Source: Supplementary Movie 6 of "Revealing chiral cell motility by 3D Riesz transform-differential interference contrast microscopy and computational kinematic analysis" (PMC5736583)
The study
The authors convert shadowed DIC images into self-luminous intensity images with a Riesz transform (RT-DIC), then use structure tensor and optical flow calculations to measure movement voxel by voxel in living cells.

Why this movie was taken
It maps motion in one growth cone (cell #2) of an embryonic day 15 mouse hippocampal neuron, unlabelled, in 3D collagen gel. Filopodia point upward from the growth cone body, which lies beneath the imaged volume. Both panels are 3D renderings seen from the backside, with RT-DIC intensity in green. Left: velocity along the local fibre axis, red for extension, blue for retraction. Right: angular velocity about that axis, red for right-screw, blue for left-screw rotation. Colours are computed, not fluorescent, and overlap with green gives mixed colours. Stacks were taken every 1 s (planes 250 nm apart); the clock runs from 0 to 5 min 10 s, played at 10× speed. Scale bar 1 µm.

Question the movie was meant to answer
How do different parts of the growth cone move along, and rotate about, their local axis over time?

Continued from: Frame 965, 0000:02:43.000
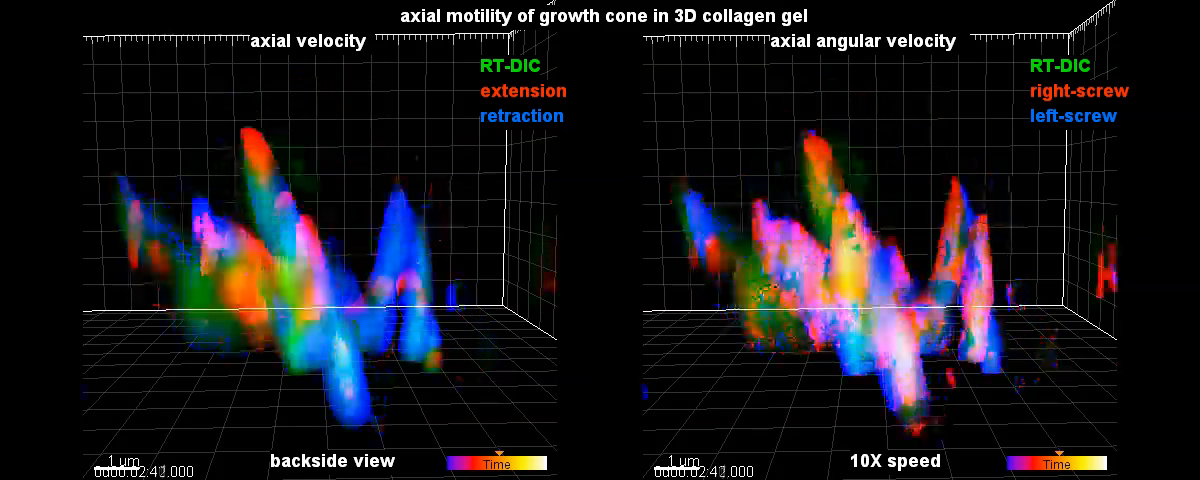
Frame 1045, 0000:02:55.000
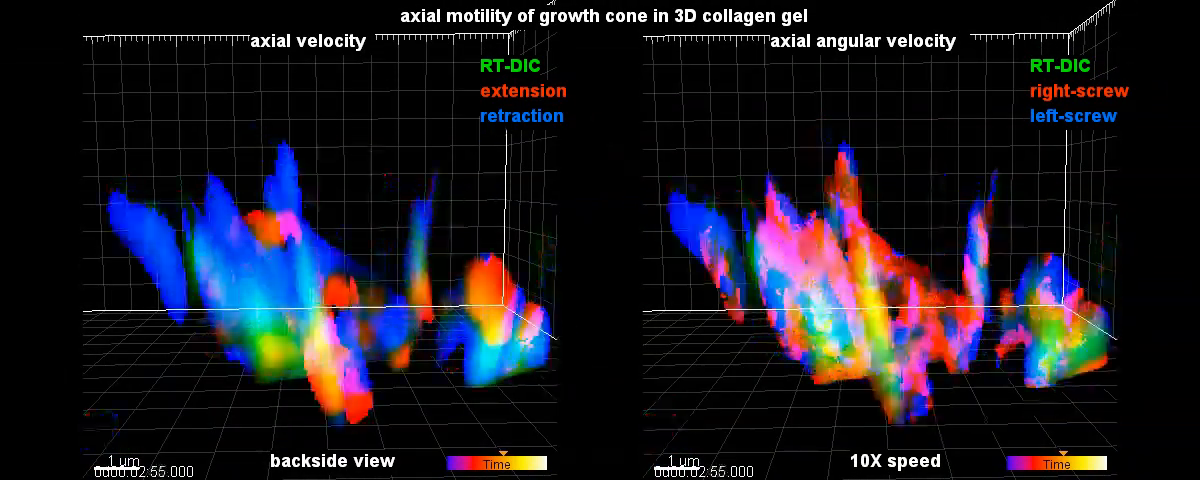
The growth cone completes another burst of protrusion and near-shared pullback while a new protrusive site appears beyond the former tall filopodium. At 168 s the outer group extends almost throughout, as do the former tall filopodium and the tip of the thick leaning process over its retracting shaft. By 170 s the outer group extends only distally and the former tall filopodium retracts, and by 173–175 s retraction dominates the fan. This staggered reversal fits a common actomyosin pull acting on locally controlled filopodia better than whole-cone drift.

The thick process keeps most of its reach until 173 s, then becomes shorter and less continuous. Its base extends beneath retracting upper parts, so its two ends move toward each other; compression or buckling is possible, as is a separate process overlapping it.

From 170 s a broad mass builds on the far side, its top extending over a largely retracting base. It may be a new veil or part of the cone entering the volume.

The thick process's upper part turns from left- to right-screw between 164 and 166 s while mostly retracting, again separating twist from axial direction.

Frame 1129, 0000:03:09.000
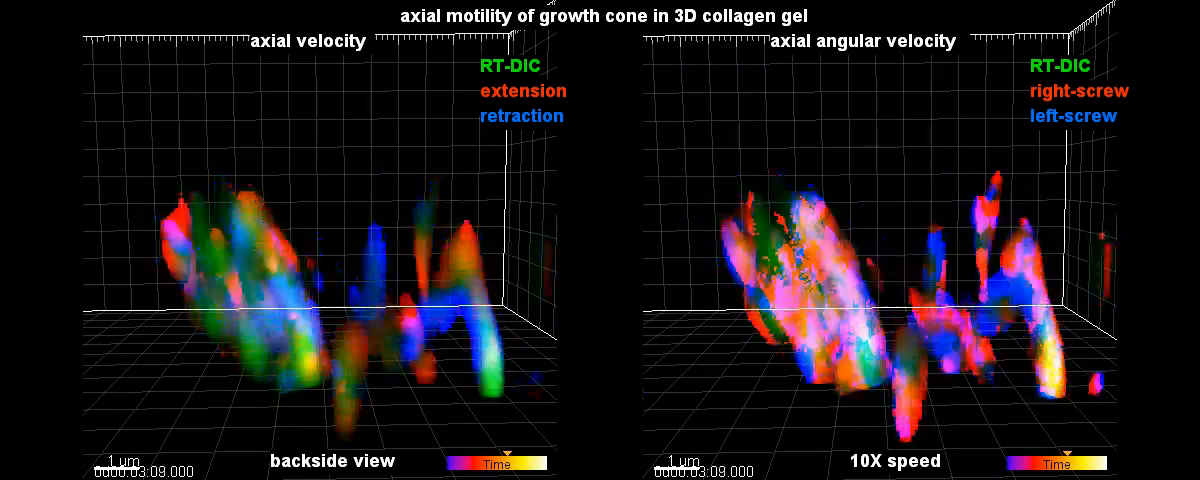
The growth cone turns its new far-side mass into a filopodium while its other filopodia converge and keep pulling rearward. Between 175 and 182 s the mass narrows and rises by somewhat under a micrometre. It extends along nearly its whole length at 180–181 s, then only at its tip over a retracting shaft by 183 s. This supports local protrusion, perhaps a veil resolving into a bundle, although reorientation could contribute. Its tip retracts at 185 s and extends again by 189 s at similar reach, while a retracting bridge, possibly membrane, appears toward the former tall filopodium.

The central peak drops about a micrometre within about a second, probably by tilting or fading. By 179 s the outer and central groups lie close together, then hold their reach through widespread retraction that peaks near 187 s, fitting balanced assembly and flow. Retraction weakens by 189 s and extending tips return, but part of the cluster has little axial or rotational signal, so pausing is local.

Slender upright filopodia between the two sides show either sense of rotation within a few seconds while mostly retracting, again separating twist from axial direction.

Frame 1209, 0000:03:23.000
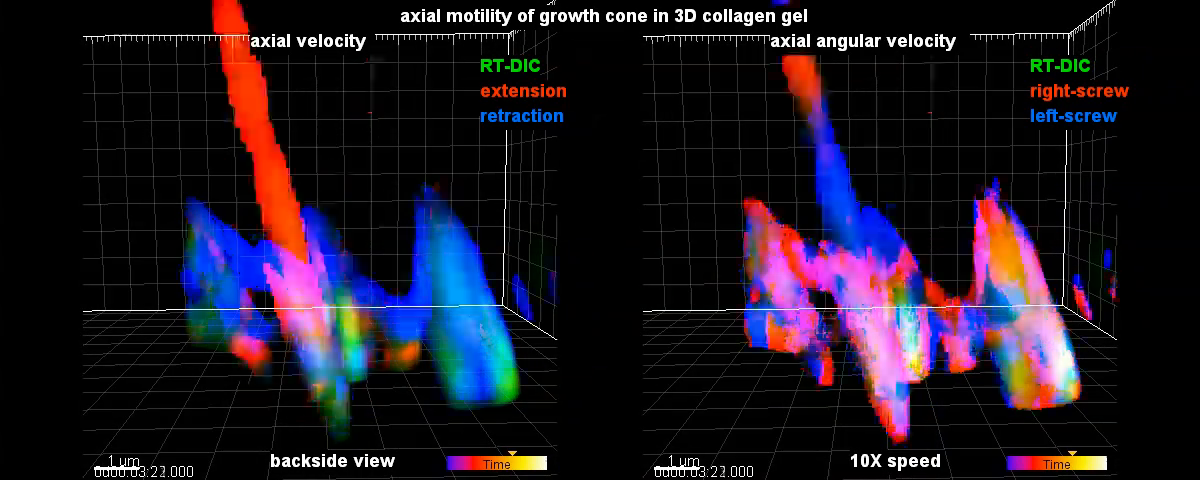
The growth cone abruptly brings up its longest process while the filopodia on both sides move rearward. Retraction covers most of the central and outer group by 195 s. Extension then spreads through the inner shafts by 197 s and splits into separate strands by 200 s. At about 201 s thin extending strands rise above the centre and point toward the far side. Within about a second a long filopodium leans the opposite way, extends throughout its visible upper shaft and leaves the top of the volume, at least 4–5 µm beyond its neighbours. That is far too fast for tip assembly, and the change of lean suggests a faint existing filopodium swinging across into view. Growth-cone filopodia are known to search by flexing at a bend (PMC9068697); rapid sliding of a bundle could contribute. Its strong velocity signal over little RT-DIC intensity also calls for caution.

The far-side filopodium broadens with extension through its middle at 193 s, possibly by membrane spreading, then retracts nearly throughout by 203 s without clear shortening. This opposes the central extension, so control is again local.

The long shaft is left-screw below and partly right-screw above while extending throughout, so twist remains separate from axial direction.

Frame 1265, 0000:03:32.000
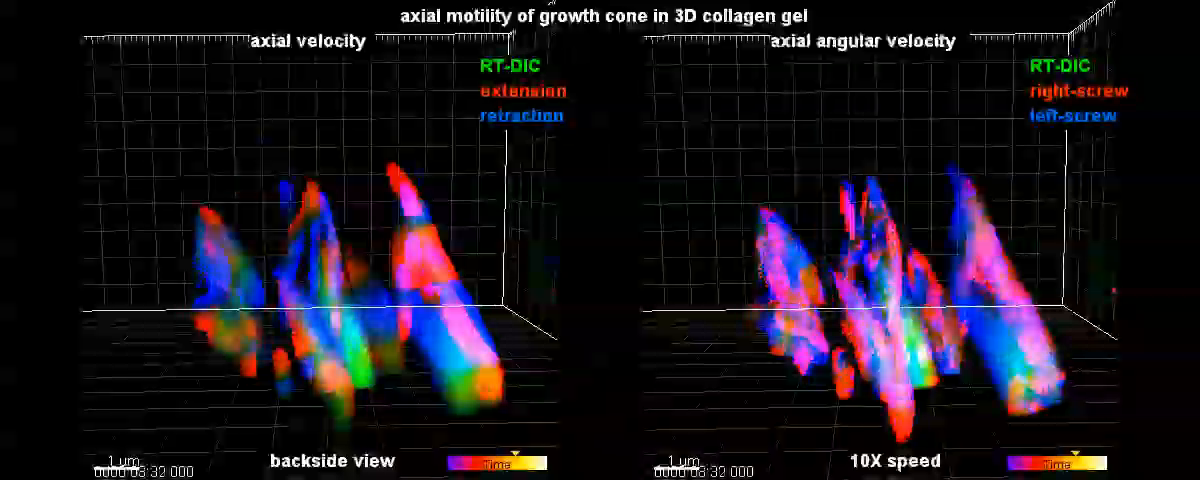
The growth cone withdraws its longest process almost as abruptly as it brought it up. The long shaft's extension fades by about 205 s as retraction spreads up from below, and by 206 s retraction fills it. The tip drops into view by 208 s, and by 212 s only short central filopodia remain at neighbouring height. The shaft disappears from its tip downward over about four seconds while keeping nearly the same line. Rapid sliding or loss of contrast from the tip is therefore likelier than sideways swinging, and ordinary rearward actin flow is probably too slow.

Control stays local: beside it, a thin filopodium extends and gains roughly 0.7 µm between 205 and 209 s, a pace plausible for tip assembly. The far-side filopodium switches from retraction to near-complete extension by 205 s, then breaks into mixed zones. By 212 s it is narrower and more pointed, with an extending tip.

The long shaft's middle turns from left-screw at 203 s to largely right-screw by about 206 s, as retraction begins, but its lower part is still left-screw then, and both senses are mixed by 209 s. Twist therefore does not simply reverse with axial motion.

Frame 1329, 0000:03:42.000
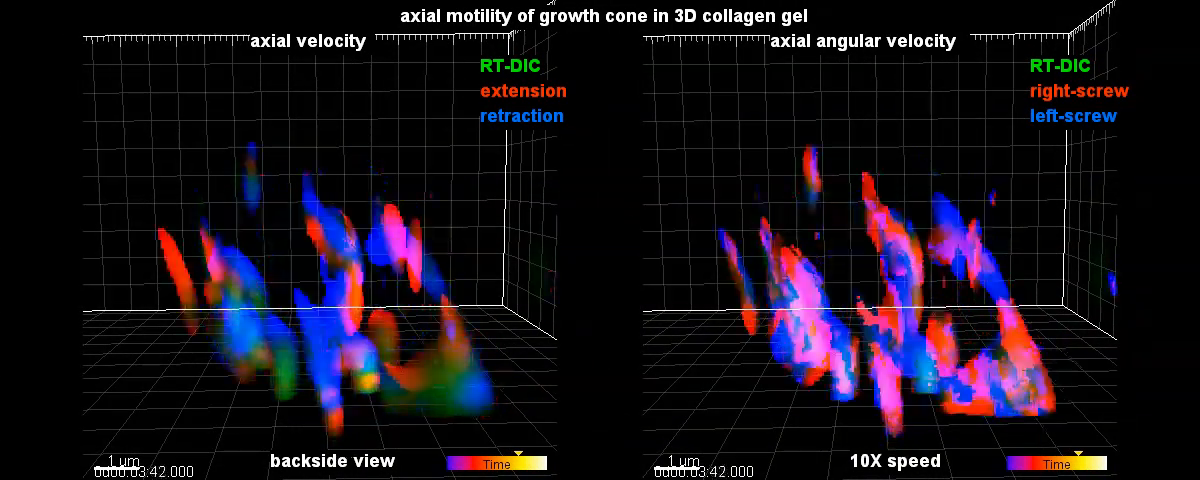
The growth cone pulls back together once more, then its far-side filopodium comes apart while protrusion shifts to the centre and the opposite edge. By 215 s retraction covers most of the outer, central and far-side filopodia with little loss of reach, but extension returns to the outer and central groups by 217 s. At 220 s the outer group retracts while a central pair extends, so any common actomyosin pull is again followed by local control.

The far-side filopodium's base spreads toward the centre, probably as membrane. Its tip retracts from 215 s but holds its reach until about 218 s, then drops somewhat under a micrometre by 220 s. By then two extending strands stand apart above a nearly motionless base; a thin link by 222 s favours thinning or fading over severing. A slender outermost filopodium appears, extending, within about two seconds, more likely swinging into view than assembled anew.

The far-side tip is right-screw while extending at 214 s, stays right-screw as it retracts, turns left-screw by 217 s and is right-screw again at 218 s, so twist again does not follow axial direction.

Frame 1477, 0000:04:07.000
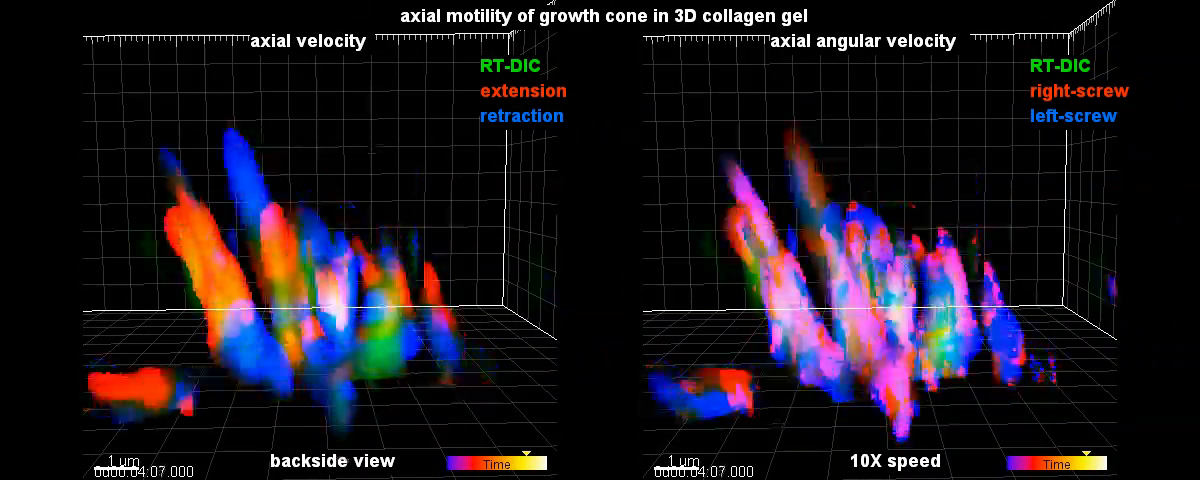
The growth cone dismantles its far-side protrusion and rebuilds a dense fan on the opposite side. At 226 s its central base extends broadly while the outer group retracts, so basal advance is local; this fits membrane spreading or a temporary easing of actomyosin pull. By 234 s the far-side filopodium and much of the centre retract, and by 239 s only a small basal mound remains on the far side, with a slim extending process there at 247 s.

The outer group extends above a retracting base at 234 s and is much thicker by 247 s, perhaps by convergence of bundles. Beside it, a tall extending filopodium appears by 243 s where faint RT-DIC signal had lingered since 226 s, so an existing filopodium swinging in is likelier than new assembly. By 247 s it retracts without losing reach and remains weakly right-screw distally, whereas the outer tip had turned from left- to right-screw while extending.

A low, sideways mass appears beyond the outer group by 243 s, possibly another part of the cone entering the volume.

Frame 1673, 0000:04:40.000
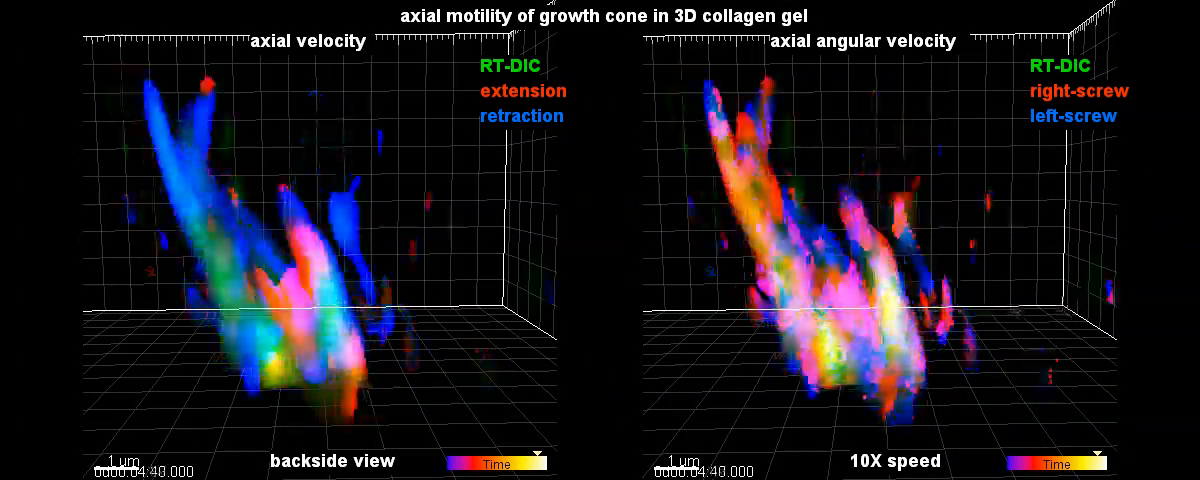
The growth cone briefly rebuilds its far-side protrusion, raises and loses a broad blade on the outer side, then shifts its longest process from the centre to the outer edge. On the far side, a filopodium appears by about 256 s extending along most of its length, retracts by 258 s at similar reach, and by 261–265 s has an extending tip over its shaft. By 270 s only a short, retracting process and an extending basal lobe remain, so that site is again unstable.

On the outer side, extension from 261 s spreads the group into a broad blade about a micrometre taller by 263 s. Nearly all of it then retracts within about a second, and by 265–266 s it breaks into fragments. Changes this wide and fast suggest a membrane sheet spreading or turning face-on more than new bundles.

A slender central filopodium holds its reach from 265 to 275 s over a mostly retracting shaft, fitting assembly balanced by rearward flow. Its tip alternates between right- and left-screw while retraction continues just below, again separating twist from axial direction.

From about 277 s it leans toward the far side and thins, while a long outer process rises over 2 µm above its 275 s neighbours within about two seconds. Its tip first extends, and by 279 s it retracts throughout. Faint RT-DIC streaks already marked the area, so swinging or convergence of existing filopodia is likelier than growth.

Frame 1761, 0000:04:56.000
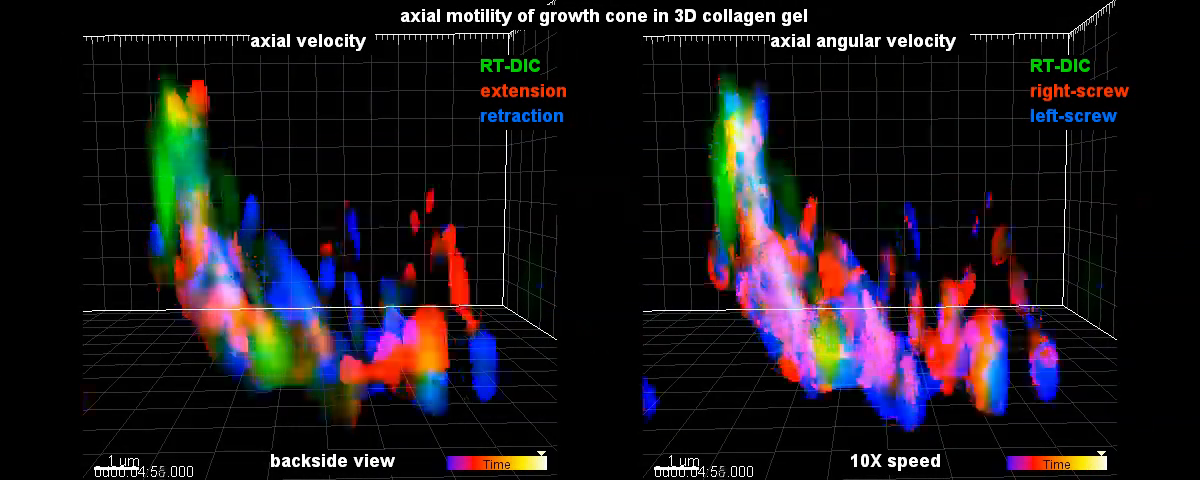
The growth cone now sustains its long outer process while building new protrusion low on the far side. The outer process keeps roughly the same reach for 16 s, so it is a lasting structure even if it first swung into view. Its upper part turns from retraction to strong extension by 287 s, retracts below a small extending tip at 291 s, then falls largely silent by 296 s. Holding length through these reversals fits tip assembly balancing rearward flow, and its two tips merging into a thicker blade suggests bundles converging.

The central filopodia mostly retract and end lower, so extension in the outer process at 287 s is local. On the far side, a retracting mass appears by 291 s; by 296 s an extending arm links the base to an extending stub. This may be spreading membrane, or part of the cone entering the volume.

The outer process turns from mostly right- to left-screw between 280 and 283 s while still retracting, then right-screw again by 285–286 s. Such brief runs leave no lasting handedness.

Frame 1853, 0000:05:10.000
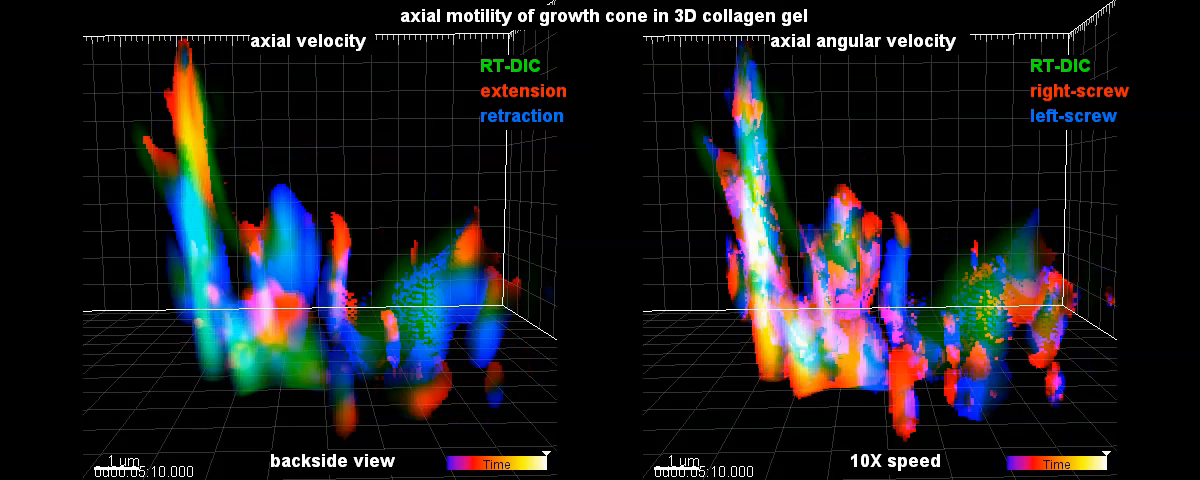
The growth cone ends the movie with its outer process at its longest, while broad new protrusion builds on the far side. The outer process gains somewhat under a micrometre, mostly by about 300 s, and keeps that reach although retraction fills it by 300 s and dominates until 307 s. By 310 s its upper half extends over a still-retracting lower shaft. Tip assembly matching or outpacing rearward flow would fit, though the process also straightens, which could add height.

In the centre, a filopodium with an extending tip at 303 s thickens and extends by about 305 s, then retracts by 307 s, losing little reach by 310 s. The far-side mass reshapes within seconds, ending as a broad, mostly retracting process with an extending tip, perhaps spreading membrane.

The outer process's upper part is mostly right-screw at 300 s, but only for about a second, and mixed by 310 s. Across the movie, axial direction tends to last a few seconds and retraction covers about twice the area of extension. Rotation is evenly split between the two senses and usually changes within a second or two, so no lasting handedness is evident in this cone.

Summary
This growth cone explores collagen with filopodia that repeatedly extend, move rearward and change neighbours. In growth cones generally, actin assembly at the tip opposes myosin-assisted rearward flow. Extending tips over retracting shafts, and filopodia that held their reach while retracting, fit that balance, although unlabelled images cannot separate actin from membrane. Over the whole movie, retraction covers about twice the mapped area of extension, which also fits net rearward flow.

At 0 s, outer filopodia extended while central shafts retracted. Protrusion then moved between sites. The outer filopodium dropped out of the maps around 58 s and was back by 62 s, and a tall filopodium dominated at 67 s but lost most of its visible length by 137 s. Protrusion occupied both sides at 149 s. A very long process crossed the volume around 202–210 s, and the far-side filopodium stood out at 212 s before breaking down by 239 s. A broad outer blade rose and fragmented within a few seconds around 263 s. An outer process, present from about 278 s, was longest at 310 s. Near-shared retractions (about 18, 25–32, 70, 78, 144, 187, 215 and 291 s) and broad extensions (about 100, 120 and 139 s) gave way to local activity, so any common pull acts on filopodia that also have local control.

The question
The movie answers this partly. Axial motion is clearly local and reversible: different filopodia, and the tip and shaft of one filopodium, often move oppositely (0, 67, 149 and 310 s). Its direction at one place usually lasts a few seconds, and broad retraction sometimes spans most of the cone (70 and 187 s). Rotation is patchier: the two senses cover equal areas, the sense at one place usually changes within a second or two, close to the sampling interval, and it does not follow axial direction. Some filopodia held one sense longer, such as the tall one, mostly left-screw from about 82 to 93 s through an axial reversal. No lasting handedness was evident. Overlapping filopodia, uncertain local axes and structures entering the volume limit the answer, especially near the base; areas and durations come from the displayed maps, not from measured speeds.

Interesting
1. Near-shared retractions recur at irregular intervals, perhaps through bursts of actomyosin pull at the base. The surrounding collagen shifts only slowly and not with these episodes, which argues against imaging drift, but the cone itself could move within the gel. Confidence is moderate to low. Tracking collagen beads alongside labelled actin, with and without myosin II inhibition, would test this.

2. Rotation sense flips too fast to establish true back-and-forth twisting. In other cells, filopodial tips and shafts turn slowly, taking tens of seconds to minutes per turn, mostly one way but with no clear sense in 40% of tips (PMC8960877). Rapid flips here may be wobble, bending or uncertainty in the local axis, with any slow right-screw bias hidden beneath. Confidence is moderate that twist is independent of axial direction and low for mechanism. Faster stacks with off-axis marks on single filopodia, with and without myosin V inhibition, would check both.

3. Processes several micrometres long appear or vanish within seconds (58–62, 201–211 and 276–278 s). Faint RT-DIC signal before or after such events, and a shaft that changed its lean within a second at 201–202 s, favour swinging or convergence into view, and thinning or fading out of it, over assembly or ordinary rearward flow. Confidence is high that assembly alone is too slow, moderate to low on which alternative. Faster, larger-volume imaging of membrane and actin labels would distinguish them.

